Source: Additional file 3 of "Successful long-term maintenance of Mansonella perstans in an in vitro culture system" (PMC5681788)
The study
The authors collect infective third-stage larvae of the human filarial nematode M. perstans from Culicoides midges that had fed on an infected donor and were then kept for 12 days. They place about 4 to 10 larvae per well on a confluent layer of monkey kidney epithelial cells (LLC-MK2) in DMEM with 10% foetal bovine serum, at 37 °C and 5% CO2, and check the wells daily by microscope.

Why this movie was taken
It is one of four recordings of the cultures, on days 20, 30, 40 and 50; this one is day 40. It is a single view through an inverted microscope at 10× magnification, with no fluorescent marker described and no drug treatment being compared. No clock or scale bar is visible in the frames supplied, and the real duration and frame interval are not stated. Many frames in the file are repeats (3313 frames). The authors scored motility by eye from 0 (no movement) through 1 (intermittent shaking of head and tail) and 2 (whole worm moving on one spot) to 3 (vigorous movement).

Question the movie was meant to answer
What do worms look like on day 40 of culture, and do they move, and if so how?

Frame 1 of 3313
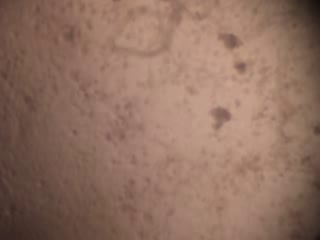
A filarial worm lies curled over a mammalian feeder layer that stands in for its human host. *Mansonella perstans* arrives in people as an infective third-stage larva from a biting midge, then normally moults and matures in the body cavities. Here serum and 37 °C supply host-like nutrients and warmth, and the LLC-MK2 cells probably add secreted factors and buffer the medium, as feeder layers do for other filariae.

Like other nematodes, the worm has only lengthwise body-wall muscle, working against a pressurised body cavity and a flexible cuticle. Shortening one side while the other relaxes bends the body, so coiling and thrashing report that nerve, muscle and energy supply still work. The recording asks whether that holds at day 40.

At this moment one slender worm is bent into an open U-shaped loop near the edge of the field, its outline smooth and unbroken where it can be followed. That posture fits a live, flexed worm, but a still frame cannot separate it from a dead one fixed in a curve. Neither its moulting stage nor its ends can be identified. The granular background is probably the feeder layer, and the compact dark clumps are perhaps aggregated dying cells.

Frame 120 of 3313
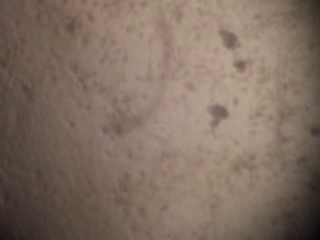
The worm is alive and actively bending at day 40, which settles the question the first still left open. Its body wall muscle keeps reversing which side shortens: the U-shaped loop gives way to a different bend, then to an almost straight body reaching the upper cell clump, then to a sharp V. It next draws mostly out of view before sweeping back as a long arc into the middle of the field. The clumps and feeder layer barely shift meanwhile, so a current or stage movement cannot explain these changes.

Such large, changing bends need working motor neurons, muscle ATP and a pressurised, intact body, so the worm has probably kept all three. It looks faint and smeared in the later postures, probably because it moves fast or lifts off the cell layer. This exceeds head-and-tail shaking (score 1) and fits 2 or 3, though speed cannot be measured without a time scale. Two curved segments early on could be one folded worm or two worms.

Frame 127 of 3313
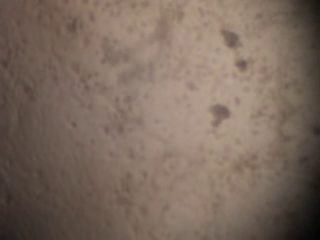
The worm bends again, quickly: the long arc that crossed the middle of the field is gone, leaving only a faint, broken smear nearer the upper edge. A stretch of body there stays close to where the arc's upper part lay, while the lower part has apparently swung up and over. This would fit body-wall muscle shortening hard along one side and folding the free half back, but the body is too blurred to trace, so its ends and exact posture are unknown.

Because many frames in the file are repeats, this swing may span only one or two new images, which favours a rapid stroke over slow coiling and pushes the estimate toward score 3. The worm may also have lifted out of focus.

The feeder cells under the former arc remain in place, and the clumps keep their shapes, moving only slightly together with the whole view. The worm therefore probably sweeps over the layer without tearing it.

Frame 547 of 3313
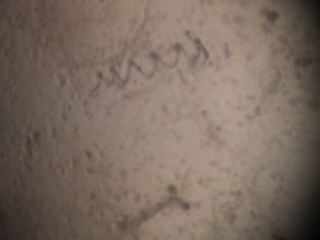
Two live worms now show at once and bend independently. As the view shifts, the first worm comes into better focus and keeps throwing its long, open body into arches, hooks and hairpins. A second worm enters beyond it, wound into about six to eight tight turns, and for a while both lie in the same view, well apart and with no body joining them.

The coiled worm's turns first show as rounded, overlapping rings, which fits a true corkscrew better than a flat zigzag. Muscle must then shorten around the body, not only on two alternating sides. Once the feeder cells hold still, the coil tilts and sends out a free end, collapses into a bunch, pulls nearly straight in the middle with turns kept at both ends, opens into loops, and re-forms as a looser zigzag a little higher up. Changing only parts of the coil argues against a rigid dead worm.

The first worm, broader-looking partly through blur, goes from a smooth curve to an arch to a sharp V at the edge of the view, and forms no tight coil. Both worms therefore still have working muscle and nerve, and both fit score 2 or more. A faint, unmoving curved line beside the coil might be shed cuticle or an edge in the layer.

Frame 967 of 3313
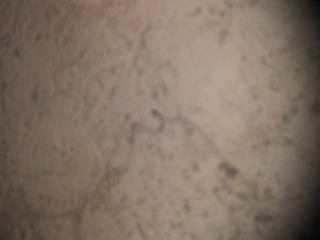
The coiled worm is reworking its whole body, not just shaking its ends. With the feeder cells holding still, its row of tight turns loosens into a long arc with a small curl at its tip. It then tightens again into rings joined by an angular middle, and later bunches up with one stretch reaching free. Neighbouring stretches of muscle are therefore probably contracting and relaxing independently, with the cuticle and internal pressure helping to straighten each bend.

The view then returns to the three dark clumps of the opening, where a long worm without a coil, probably the first one, is still very active. It lies outstretched, folds into hairpins, opens into a wide S and folds again, until it passes out of view on the far side of the clumps from the coil. Next the view goes back past the fixed curved line to the coiled worm, which has moved away from that line and reaches a long stretch to the next dark clump, ending with a hooked end and an S-bend.

The two worms thus share the well but differ in posture, and both move the whole body. Score 2 is certain for each and 3 plausible. The curved line never moved against the cells, so it is more likely a feeder-layer edge than cuticle.

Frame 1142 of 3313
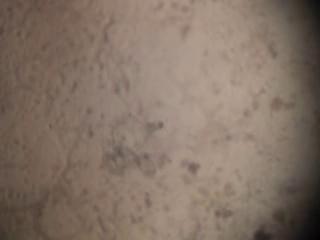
The worm repeatedly gathers its whole body into a knot and throws it open again, while the feeder cells and the clump beside it hold still after an initial shift of view. From a dense bunch, it unfolds into a zigzag with a ring at one side and a long, gently curved stretch trailing away. It then folds into loops, sends out a stretch ending in a figure-of-eight, and collapses into a compact tangle that is looser and blurred by now.

Tight bends beside nearly straight stretches suggest that local muscle groups are controlled separately, rather than one wave sweeping the body. The knot's dark spots probably mark overlapping or upright body, not swelling. So much visible length could also mean two entangled worms.

The activity stays within one small area, perhaps because loose fluid and a smooth layer offer little to push against. Sustained whole-body thrashing makes score 3 more likely, and such repeated work implies a continuing energy supply at day 40.

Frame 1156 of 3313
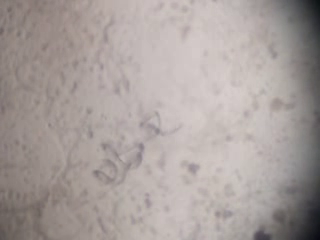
The worm bursts out of its tangle, and nearly its whole visible length changes shape in what may be only two new images, since the file repeats frames. The blurred bunch first spreads into a W-like set of folds with a loop arching above it. It then splits into a group of tight bends on one side and a triangular loop with a thin free end pointing away. Body-wall muscle along the worm is probably switching sides at many points almost at once. The feeder cells and nearby clump stay put, so the worm drives this itself.

The dark spots shift to new folds and crossings as the posture changes, supporting overlapping or upright body over fixed swellings. Only a very faint bridge, if any, joins the two groups, so a lifted middle of one worm or two worms both remain possible. Such rapid whole-body reshaping favours score 3. The latest posture looks held, but is probably a repeated image, not a rest.

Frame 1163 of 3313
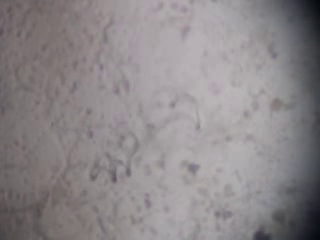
The worm completes another gather-and-throw cycle: it pulls the triangular loop and free end back into a blurred bunch, then flings out a new posture. One part now forms a zigzag with a ring above it, while a faint arched stretch reaches farther across the feeder layer than the earlier free end did, apparently doubling back in a hairpin. This happens over perhaps two new images, with feeder cells and the nearby clump fixed, so the worm's own muscle drives it.

The zigzag's darkest points are now the turns along one side, which supports body tilting toward the viewer there. A partly helical coil would produce this, though flat, tight folds could too. The arched stretch begins close to the ring, making one continuous worm somewhat more likely, but a gap remains and two worms are not excluded. Its faintness probably reflects lift-off or fast motion. Repeated recoil and extension without visible weakening again favours score 3.

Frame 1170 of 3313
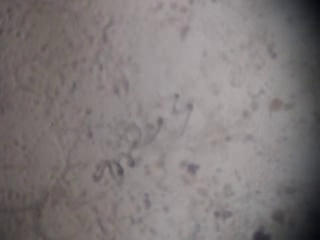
The worm now bends its far stretch, while the zigzag part largely keeps its place. The arched hairpin has been replaced by shorter, tighter curves: one stretch ends in a dark turn beyond the ring, and farther out a small U-shaped trough joins two dark points, with a thin straight length trailing from one. The zigzag shifts slightly and its folds become narrower, while the feeder cells and nearby clump stay fixed, so muscle is reshaping the worm.

Bends, ring and outer curves now lie roughly along one slanting line, which makes one long, partly helical worm more likely, although gaps still allow two. Dark points at the turns, on the lower side of the zigzag but the upper side of the outer part, fit body running toward or away from the viewer. This serial pattern weakens my earlier view that local muscle groups act separately: a travelling or helical wave is also possible, but its direction cannot be read here. Whole-body activity continues, consistent with score 3.

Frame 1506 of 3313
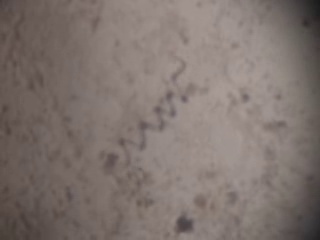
The worm carries its coil to the other side of the neighbouring clump, so it does more than thrash on the spot. It first gathers into a looped tangle over the clump, then throws out a long, gently curved stretch that runs past it, with a hairpin at one end and tight bends at the other. That nearly continuous body makes one long worm much more likely than two entangled ones.

After the view itself shifts, the worm forms rings with a broad arch, then a coil with a wavy trailing part and a curl by the clump. It ends as a regular zigzag of about five or six turns with a free, hooked tip. The turns darken along both sides, as expected where a helix runs toward or away from the viewer, so muscle contraction probably rotates around the body.

My earlier view that activity stays within one small area was too narrow: measured against the feeder cells, the middle of the worm has shifted by roughly a third of the field's width. In a closely similar scale used for *Loa loa*, vigorous movement means whole-body shaking plus migration from spot to spot (PMC5930665), so this travel makes score 3 more likely.

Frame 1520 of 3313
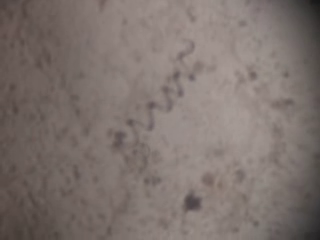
The worm is holding its coil: the view slides across the well, but the zigzag, its hooked tip and the neighbouring clumps move together, so little or no movement is the worm's own. Because the view shifts more than once, these are not just repeats of one image, and the coil had already taken nearly this form shortly before, so the pause is real.

Keeping five or six turns in place probably takes steady tension in muscle on the inner side of each bend, or else this coil is close to the worm's resting shape. The turns do not visibly travel along the body here, so there is no evidence at this moment for a wave or rotating contraction; my earlier suggestion of rotation describes at most how the coil is arranged.

The faint loop below the coil also stays nearly put. It is probably more of the same body, because the worm's other end formed a curl on that spot just before, and that curl ran on into the coil.

After such strong thrashing, a pause does not indicate death or fatigue, and score 3 remains likely from the earlier movement.

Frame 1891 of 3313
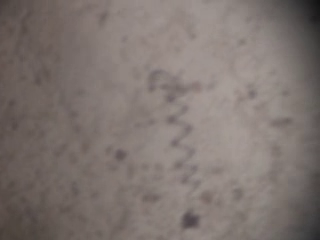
The worm first prolongs its pause, the turns creeping only slightly toward its lower end while the feeder cells stay fixed, and then becomes active again. As it starts, it seems to thread lengthwise through its own coil: several middle turns keep their places against the cells while the hooked tip is drawn in and the opposite end reaches past the dark clump. If the same body is sliding through fixed turns, bends must pass backward along it as it advances, which would be corkscrew-like crawling and would revive the travelling-wave idea. Folding one end while unfolding the other could look similar.

The worm then reshapes far more, breaking the coil and rebuilding it along a new direction. One end swings out as a long arc, the body gathers into a knot with loops on either side, and about five turns re-form toward the large dark clump, with an arch bunched at the other end. The faint loop below the old coil opened into the reaching end and left its place, which confirms it was body.

Recovering the coil at a new angle suggests a preferred posture. The long hold followed by renewed vigour shows that this worm alternates rest and activity, which supports score 3 for the active bouts.

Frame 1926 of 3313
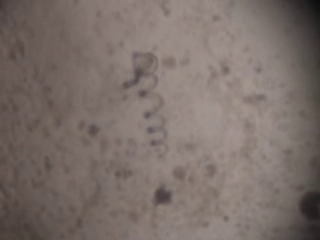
The worm now works its two halves differently: the half near the large dark clump holds its coil, while the other half unfolds and gathers again. From the bunched arch, the active half throws out a long stretch with a sharp bend and a ring at its end. It keeps roughly that posture while the view shifts, then pulls back into a boxy loop with a short, dark stub, probably overlapping or upright body.

Measured against the clump, the coiled half draws in only slightly and its turns crowd closer together, so muscle there probably holds or mildly increases tension. Regional control of muscle explains this better than one wave running the whole length, which weakens the travelling-wave idea for this stretch.

The turns now look rounded on one side and pinched into dark points on the other. A tilted helix would look like this, strengthening the case for a true corkscrew over a flat zigzag. Movement remains well beyond score 1.

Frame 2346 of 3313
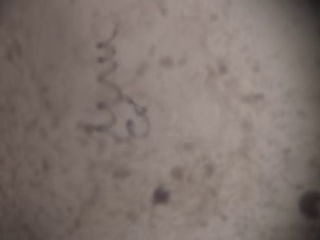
The worm recruits both halves of its body, so the earlier split between a holding half and an active half was only temporary. The half that had held its coil opens into a zigzag with a wide hook, tightens, then opens again. Meanwhile the other half goes from crossed loops to a reaching stretch to its own row of turns. At full extension the two halves join in one continuous line, supporting a single long worm. The coiling state therefore appears able to switch along the body, probably through changing motor-neuron drive to local muscle.

The worm then gathers into a bunch and re-forms a regular coil farther from the large clump, which stays put. The feeder cells keep the same sharpness while the bunch blurs, so the worm itself is moving fast or lifting. As it opens, one line can be followed from a curl at one end, round a bend by the small clump, to a hook at the other. The strands that now seem to fork and cross beyond the coil are therefore probably the same body doubled back, not a second worm. Repeated whole-body reshaping without visible decline still favours score 3.

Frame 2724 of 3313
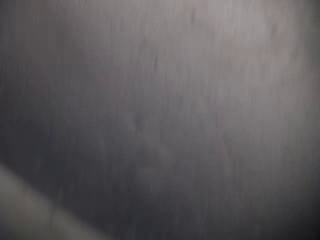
The worm is probably thrashing in the medium above the feeder cells rather than crawling on them. While its coil was sharp the cells were blurred, and once focus drops to the cells, the worm turns soft and broad. This weakens my earlier ideas that it slides through turns braced on the layer, since apparent contacts may only be overlap in depth.

Its muscle first pulls the coil into a compact knot with one angular end, then opens it into loops, a hooked arch with a wavy tail, and a faint zigzag with a long arc beside the clumps. As the view moves it reaches out and bunches again. That is another whole-body cycle without visible weakening, so score 3 stays likely.

In focus, the layer carries many small granules and ragged clumps around a smoother patch, perhaps rounded or dying cells after long culture. The view then sweeps past the large dark clump, with loops of the worm probably still beside it, and on past the opening group of clumps. No worm lies there now, so the first worm has moved elsewhere or out of reach of the view. Beyond a bent dark clump the view nears the well wall, too blurred at the end to judge motility.

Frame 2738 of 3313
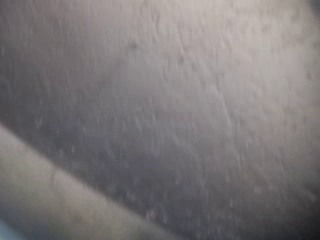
The feeder layer appears to persist right up to what is now more clearly the well wall, so the culture still has host-like cells at day 40 even here. When in focus, the surface shows a fine, mostly continuous texture rather than large bare gaps, which makes the ragged patches noted earlier look more local than layer-wide. Small bright bodies gathered near the wall are perhaps rounded or shed cells collecting at the margin, but without a viability marker their state is unknown.

A worm has probably just swung into this part of the well. A small dark spot with a long, straight, faint trail appears over cells where nothing lay one image earlier. Its slender outline, far longer than any clump or granule, fits a worm held well above the layer and so out of focus, though one sighting cannot show movement or a score.

The thin line in the layer and the short dark line on the wall both shift together with their surroundings, so they are probably a crease or cell border and a surface mark, not a crawling worm.

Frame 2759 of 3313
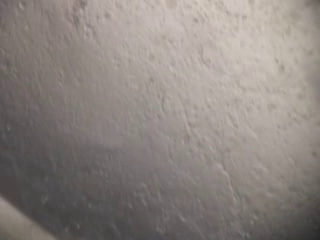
A worm is moving above the feeder cells near the well wall. The long shadow bends at its end, then fades and gives way to a paler, bent streak lying at a different angle closer to the wall, while the cells and the wall mark only slide together with the view. A body that changes shape in this way between successive new images is not drifting debris or uneven light; it fits a worm bending its whole length. The change from dark to pale is probably the same body passing to another depth, where its out-of-focus edge bends light differently.

It stays soft even when the feeder cells are sharp, so it hangs in the medium rather than lying on the layer. Whole-body movement off the layer fits score 2 or more, although its ends and full length cannot be traced.

The feeder layer looks continuous as the view moves away from the wall, with fine relief and scattered dark granules but no large bare gap. The jagged line keeps its shape and place among neighbouring cells, supporting a crease, cell border or scratch over a worm.

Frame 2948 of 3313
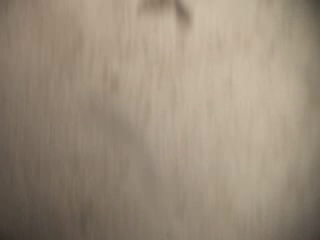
A live worm thrashes in the medium above the feeder cells near the well wall, in full view of a layer that hardly moves. Its blurred body is different in every new image: it bunches close to the wall, flings out as a long stretch, bends into an arch, folds into a V and a hairpin, then stretches across the layer again with a hook or ring at its far end. The stretches nearer the wall look pale and the far ones dark, probably because the body slants through different depths. Such whole-length bending, repeated without a pause, needs working muscle and nerve and favours score 3.

The coiled worm was still beside its distant clump only about a dozen new images before this body appeared. This is therefore probably another animal, either the uncoiled worm of the opening or a third.

The feeder layer shows no visible response beneath it. Its jagged line and curved, crack-like edges stay fixed, favouring creases or sheet borders. Granules and rounded bodies are denser away from the wall, perhaps shed or dying cells.

The view now sweeps away. The broad slanting shadow that enters has the same shape and place beside the bent dark clump as when the view came this way before, so it belongs to the dish and not to a worm.

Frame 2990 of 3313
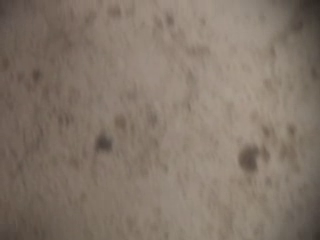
The view leaves the thrashing worm by the wall and retraces its path over the feeder layer, and no worm can be identified on the way. Each group of clumps keeps its shape and spacing and moves with the surrounding granules, and each is familiar: the bent clump, the three dark clumps of the opening, and then the large dark clump near which the coiled worm had worked. Their unchanged form after the worms' long thrashing shows that they are stuck to the layer or held firmly together. They are probably aggregates of shed or dying LLC-MK2 cells, though their viability is unknown.

The bent, two-armed object has the same angle and size as when it was first passed, so it is a clump and not a flexed worm. The slanting shadow also shifts with the layer, so it says nothing about motility.

Granules are denser around a smoother patch, suggesting local differences in cell shedding or cover, although blur hides the cell borders. The view only skirts the places where worms were last seen and is smeared by its own motion, so this absence does not change the motility score.

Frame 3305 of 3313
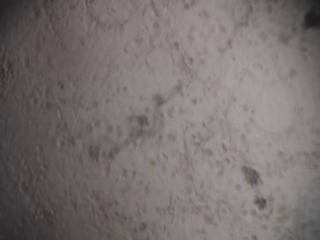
A live worm is again in view and active, and it has come to a place that was empty before. The ground is the opening one: the paired clumps and the small dark spot near them match those where the first worm was seen bending. No worm lay beside that spot when the view last passed, so this one has travelled there since, unless moving the dish carried it.

The body is never the same for long. It loops over itself, forms a sharp zigzag, a row of short turns, broad loops, and a tight hairpin with a faint stretch reaching far to one side, then bunches beside the dark spot. Now it lies along a kinked, slanting line with blurred folds at its lower end. The clumps keep their shapes and spacing, so body-wall muscle, not flow, drives these changes.

Some stretches are sharp together with the cells while others blur, so the body spans several depths and part lies near the layer. My idea that worms thrash only in the medium above was too strict.

The rows of turns suggest the coiled worm, last seen roughly a third to a half of the field's width away, but identity and moulting stage stay unknown. Whole-body bending plus probable travel makes score 3 likely. The smooth round patches stay fixed in the layer, perhaps fluid-filled domes, as in some kidney epithelia, or thin areas.

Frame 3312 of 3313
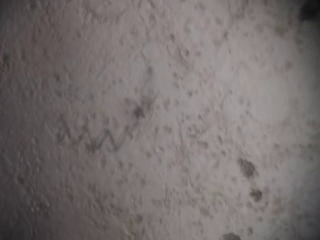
The worm is still reshaping its body as the recording ends. The dark point at its middle shifts exactly with the feeder cells and has stayed there while the worm changed around it, so it is a small clump in the layer that the body crosses, not a knot in the worm. Beyond that point, the free part swings from a slanting position to a steeper one, so muscle there has probably changed which side it shortens. The other end now shows a row of about four or five sharp turns where blurred folds lay before. The worm has either tightened this coil or brought it into the plane of focus; similar turns showed there a little earlier, so the coil was probably not new.

The coil resembles those seen elsewhere in the well, supporting a preferred, probably helical posture. This last change is modest, but the repeated whole-body bending earlier still makes score 3 likely at day 40. It shows working muscle and nerve, not moulting stage or how many worms survive.

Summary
*Mansonella perstans* worms, kept in serum-containing medium at 37 °C over monkey kidney cells, bend by shortening lengthwise body-wall muscle against internal pressure and a flexible cuticle. Frames are the only clock here. A worm lay looped at frame 1 and had changed posture repeatedly by frame 120. By about frame 230 a second, tightly coiled worm shared the view with it, and both moved independently. A long, uncoiled worm, probably the first, was still bending at the opening site around frames 823–913. From frame 931 to about 2665 the view followed the coiled worm, which gathered into knots, threw itself open and moved past a cell clump. It held a regular coil from about frame 1500 to 1640, then resumed, with its two halves sometimes acting differently (frame 1926). Near the well wall (about frames 2737–2929) an out-of-focus worm thrashed above a largely continuous feeder layer. The view then returned to the opening site, where a worm reshaped its body to the end and showed another row of sharp turns at frame 3312.

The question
On day 40 the worms are long and slender, and they do move. One is mostly coiled into a corkscrew; another bends in open arches and hairpins. They throw the whole body into loops, knots and zigzags, with at least one long pause, while the feeder cells stay still. Frames 229–283, 1142–1170, 1891–2346, 2767–2929 and 3049–3312 show this best. The movie answers clearly that at least two live, motile worms are present and that movement exceeds head-and-tail shaking. Score 3 is likely, because the coiled worm also shifts its place by about a third of the field's width between frames 1170 and 1506, and a similar scale for *Loa loa* counts migration as vigorous (PMC5930665). Real speed cannot be measured. Blur hides the ends and any anatomy, and a moving view cannot give moulting stage, total worm number or survival rate.

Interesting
1. The coiled worm returns to a regular coil at different angles and places (frames 547, 1520, 1891, 2346), and the last worm coils too (frame 3312). The rounded rings around frames 235–283 make a true helix fairly likely. The opening worm formed no tight coil up to frame 919, and spaced frames of the day-30 recording show open bends only, so the coil may be a state, or a trait of some worms. Focus stacks, and comparison with worms relaxed by a paralysing drug, would test it.

2. One half held its coil while the other unfolded (frame 1926), then both reshaped (frame 2346). Near frames 1650–1690 turns stayed put while one end was drawn in and the other advanced. This suggests regional motor control, perhaps with bends passed along the body. Confidence is moderate, since overlap could mislead. Timed high-speed imaging of single worms, with curvature mapped along the body, would separate local bending from travelling waves.

3. The feeder layer still looks continuous at day 40 but carries granules, clumps and smooth round patches. The clumps kept their form throughout, even beside thrashing worms. They could be dying cells, and the patches fluid-filled domes. Confidence is low. Viability dyes, focus stacks and worm-free control wells would show what they are and whether worms cause them.

